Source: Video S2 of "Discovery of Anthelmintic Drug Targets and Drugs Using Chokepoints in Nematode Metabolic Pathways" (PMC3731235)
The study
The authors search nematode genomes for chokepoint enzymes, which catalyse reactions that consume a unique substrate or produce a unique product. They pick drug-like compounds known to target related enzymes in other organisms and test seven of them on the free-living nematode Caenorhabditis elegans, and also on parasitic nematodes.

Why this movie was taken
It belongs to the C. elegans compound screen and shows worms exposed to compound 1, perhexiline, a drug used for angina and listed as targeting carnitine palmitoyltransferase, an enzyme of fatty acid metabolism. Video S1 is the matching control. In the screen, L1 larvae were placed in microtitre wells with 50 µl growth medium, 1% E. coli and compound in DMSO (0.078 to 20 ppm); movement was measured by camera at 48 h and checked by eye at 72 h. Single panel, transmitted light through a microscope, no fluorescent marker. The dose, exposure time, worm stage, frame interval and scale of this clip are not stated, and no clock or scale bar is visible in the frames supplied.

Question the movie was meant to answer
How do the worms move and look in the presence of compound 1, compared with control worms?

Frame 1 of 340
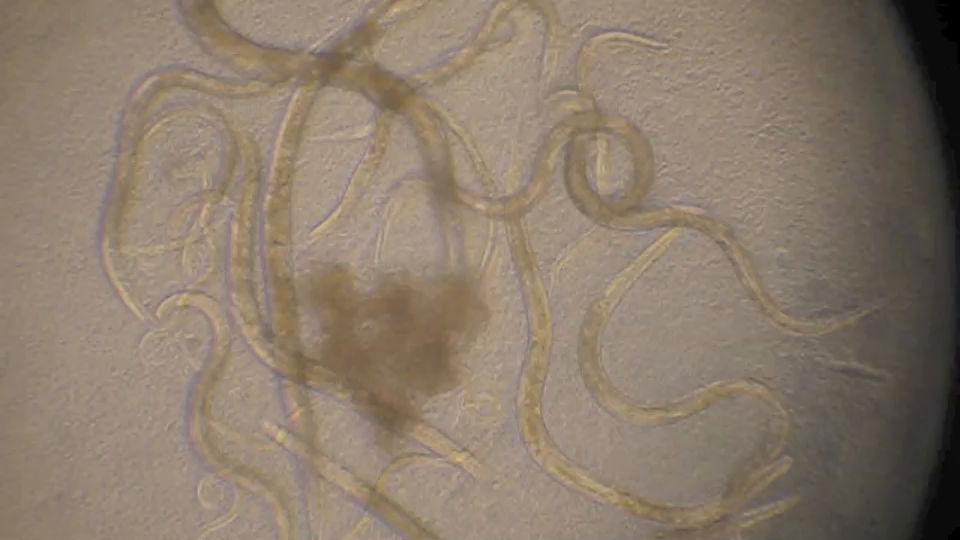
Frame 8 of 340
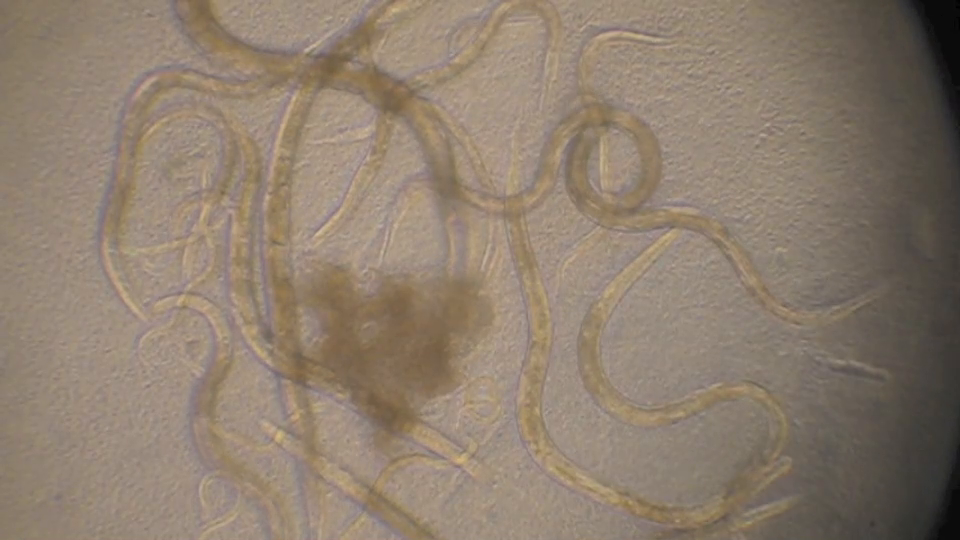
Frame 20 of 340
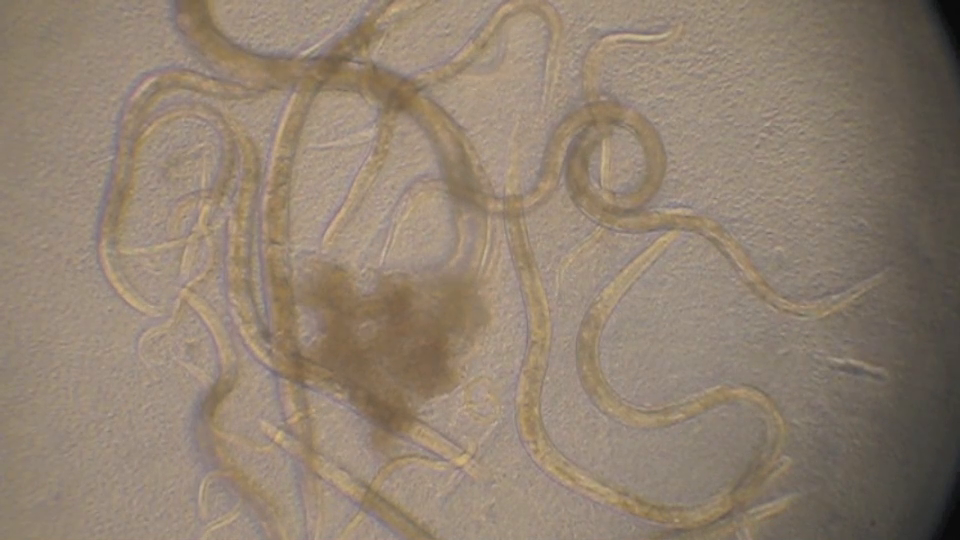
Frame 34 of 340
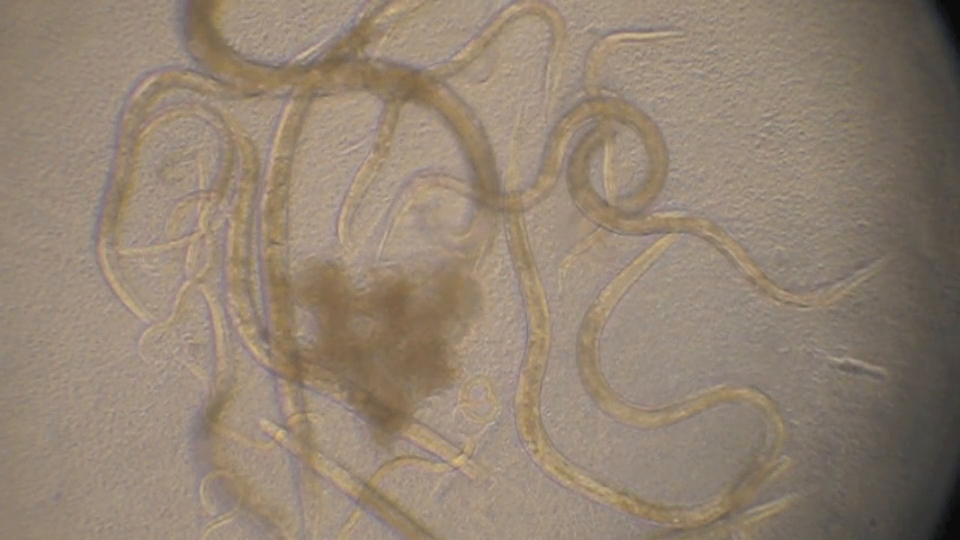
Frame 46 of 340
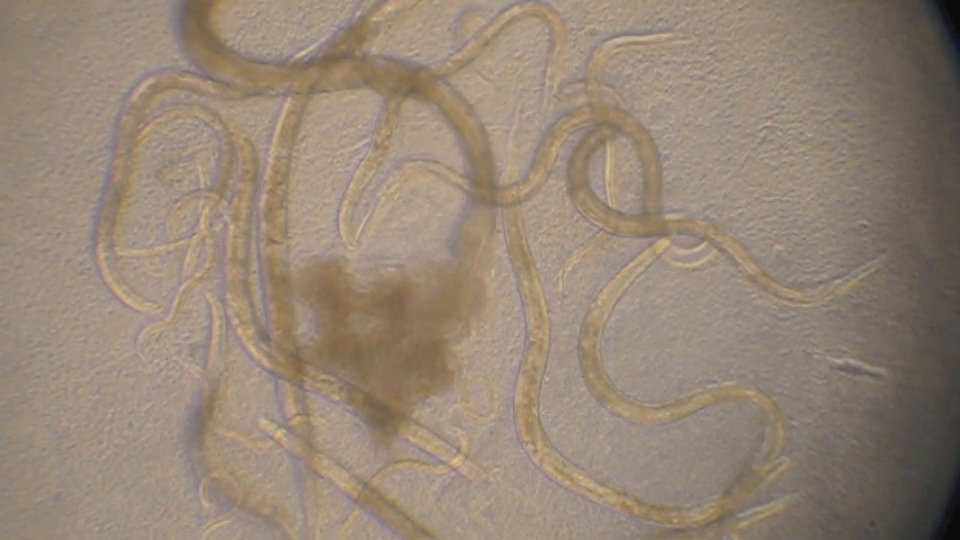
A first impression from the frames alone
Slow, deep, S-shaped bending looks more like a loaded crawling gait than failed swimming. Seen: the long worms hold two or more bends per body. The coiled worm repeats a posture after about 120 frames. The S-shaped worm's tip hooks (about 175-214), opens (about 223-262) and hooks again (about 268-340), so its cycle is of similar order. Established: C. elegans in thin fluid makes fast, shallow C-shaped bends, and under high mechanical load makes slower, more strongly curved S-shaped bends. Inference: 'reduced motility' may be partly a change of gait, caused by contact with the well floor, tangling or a viscous film, or by a drug effect on gait-controlling circuits. This differs from a simple energy shortage, which would be expected to weaken bending; these bends are slow but deep.

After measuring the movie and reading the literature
Drugged worms bend deeply but very slowly
In one clip, perhexiline-treated worms move far more slowly than control worms yet keep deep S-shaped bends, but control worms in the same crowded setting also show such bends, so a drug-caused switch to a crawling gait is not shown.

The tests that would settle a gait change, isolated treated and control worms at a known frame rate, cannot be run on these movies. What can be checked gives a mixed answer: the slowness and shape are real, the repeated cycle is not established, and a change of gait against control is not shown.

Slow: the mean pixel autocorrelation in Video S2 takes 14 frames to halve, against 2 in the control and 5-6 with compounds 7 and 2, assuming equal frame rates. Deep and multi-bend: 3 of 3 traced worms show opposite bends, the S-shaped worm in every traced frame and the others in many, with strong hooks near the free ends.

Bends travel away from the tip in 2 of 3 worms. In the coiled worm one moves from 32 to 140 pixels from the tip over frames 160-240; in the lower-left worm one moves from 24 to 136 pixels over frames 160-280, weakening as it goes. This favours the first reader's idea of slow undulation. The third, the S-shaped worm, differs: its head end hooks and opens while its body bends persist, and its internal granules slide only 27 pixels past the first body bend in 330 frames, in two bursts. A less robust anchoring gave 75 pixels, and a motionless neighbour 2. That slow backing through nearly fixed bends also resembles low-slip crawling, but is small.

Against a gait change: a traced control worm holds alternating bends of similar curvature, and worms with compounds 2 and 7 do so by eye. Shape is therefore not a mark of perhexiline. Nor was a repeat found. Posture self-similarity in the coiled worm's region is -0.14 at lag 120 with no second peak, and the S-worm's hooks are unevenly spaced. This is a weak test and shows lack of support only.

The best account, inferred, is ordinary reduced motility in a crowded, contact-rich field, with the same kinds of shapes as control worms at lower speed. Contact may well shape the bends, but was not tested. Slow, deep bending does not exclude an energy shortage, since slow bending needs little power. The cause is untested.

The paper reports slow, twitchy movement and plots motility against dose, without posture or gait. Shorter, slower waves under load are established in untreated worms (PMC4277086). What remains new is a description of three worms in one clip, with no dose or clock.

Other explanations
1. Contact- or load-shaped slow crawling (about 20%; overlaps the best account). FOR: short-wavelength deep bends; bends travelling from the tip in 2 of 3 worms; S-worm slides slowly through nearly fixed bends, as low slip would give. AGAINST: no full repeated cycle found; S-worm movement is small and in bursts; similar bends in fast-moving control worms, so no change of gait against control is shown.
2. Drug action on gait-selecting circuits (about 4%). FOR: nothing specific. AGAINST: same shapes in control; no isolated treated worm.
3. Neuromuscular curling or twitch effect (about 5%). FOR: tight coil at frames 280-340; paper reports twitchiness. AGAINST: most bodies are S-shaped; coils also in S1 and S3.
4. Simple energy shortage: not separable. Slow but deep bends do not exclude it, because slow bending and held posture need little power (inference).
5. Imaging artefact (<2%): drift <=4.2 px. Different frame rates could change the ratios.

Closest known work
PMC4277086 is the nearest for gait (passages opened): thin fluid gives fast waves longer than the body; viscous fluid or agar gives shorter, slower waves. Same: slow, short-wavelength bending. Differs: untreated, isolated, regular cycles.
PMC3731235 (source, opened): same drug and slow movement; no shape analysis.
Abstract only: PMC2430527 (posts in liquid give a gait mixing swimming and crawling; those worms are fast), PMC9637769 (thrashing versus crawling by viscosity), PMC10523214 (entangled worm blobs; no drug assay).
The perhexiline motility search returned only the source paper as relevant. Left as new: only the descriptive shape and bend-travel measurements from this one clip.

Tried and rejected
My own first reading, that body bends in general do not travel, was rejected on recheck: it holds for 1 of 3 traced worms, and a check shows travel in the other 2. A 120-frame cycle: not supported. Multi-bend shape as a perhexiline signature: rejected. A large S-worm slide of 75 px was reduced to 27 px by a fixed path. Absolute beat frequency: abandoned, frame rate unknown. S5/S6: too few moving pixels. Full segmentation was not attempted because worms overlap; midlines are hand-node splines in 10-15 frames per treated worm and 2 frames of one control worm. Hidden tips and frame edges make arc positions approximate.

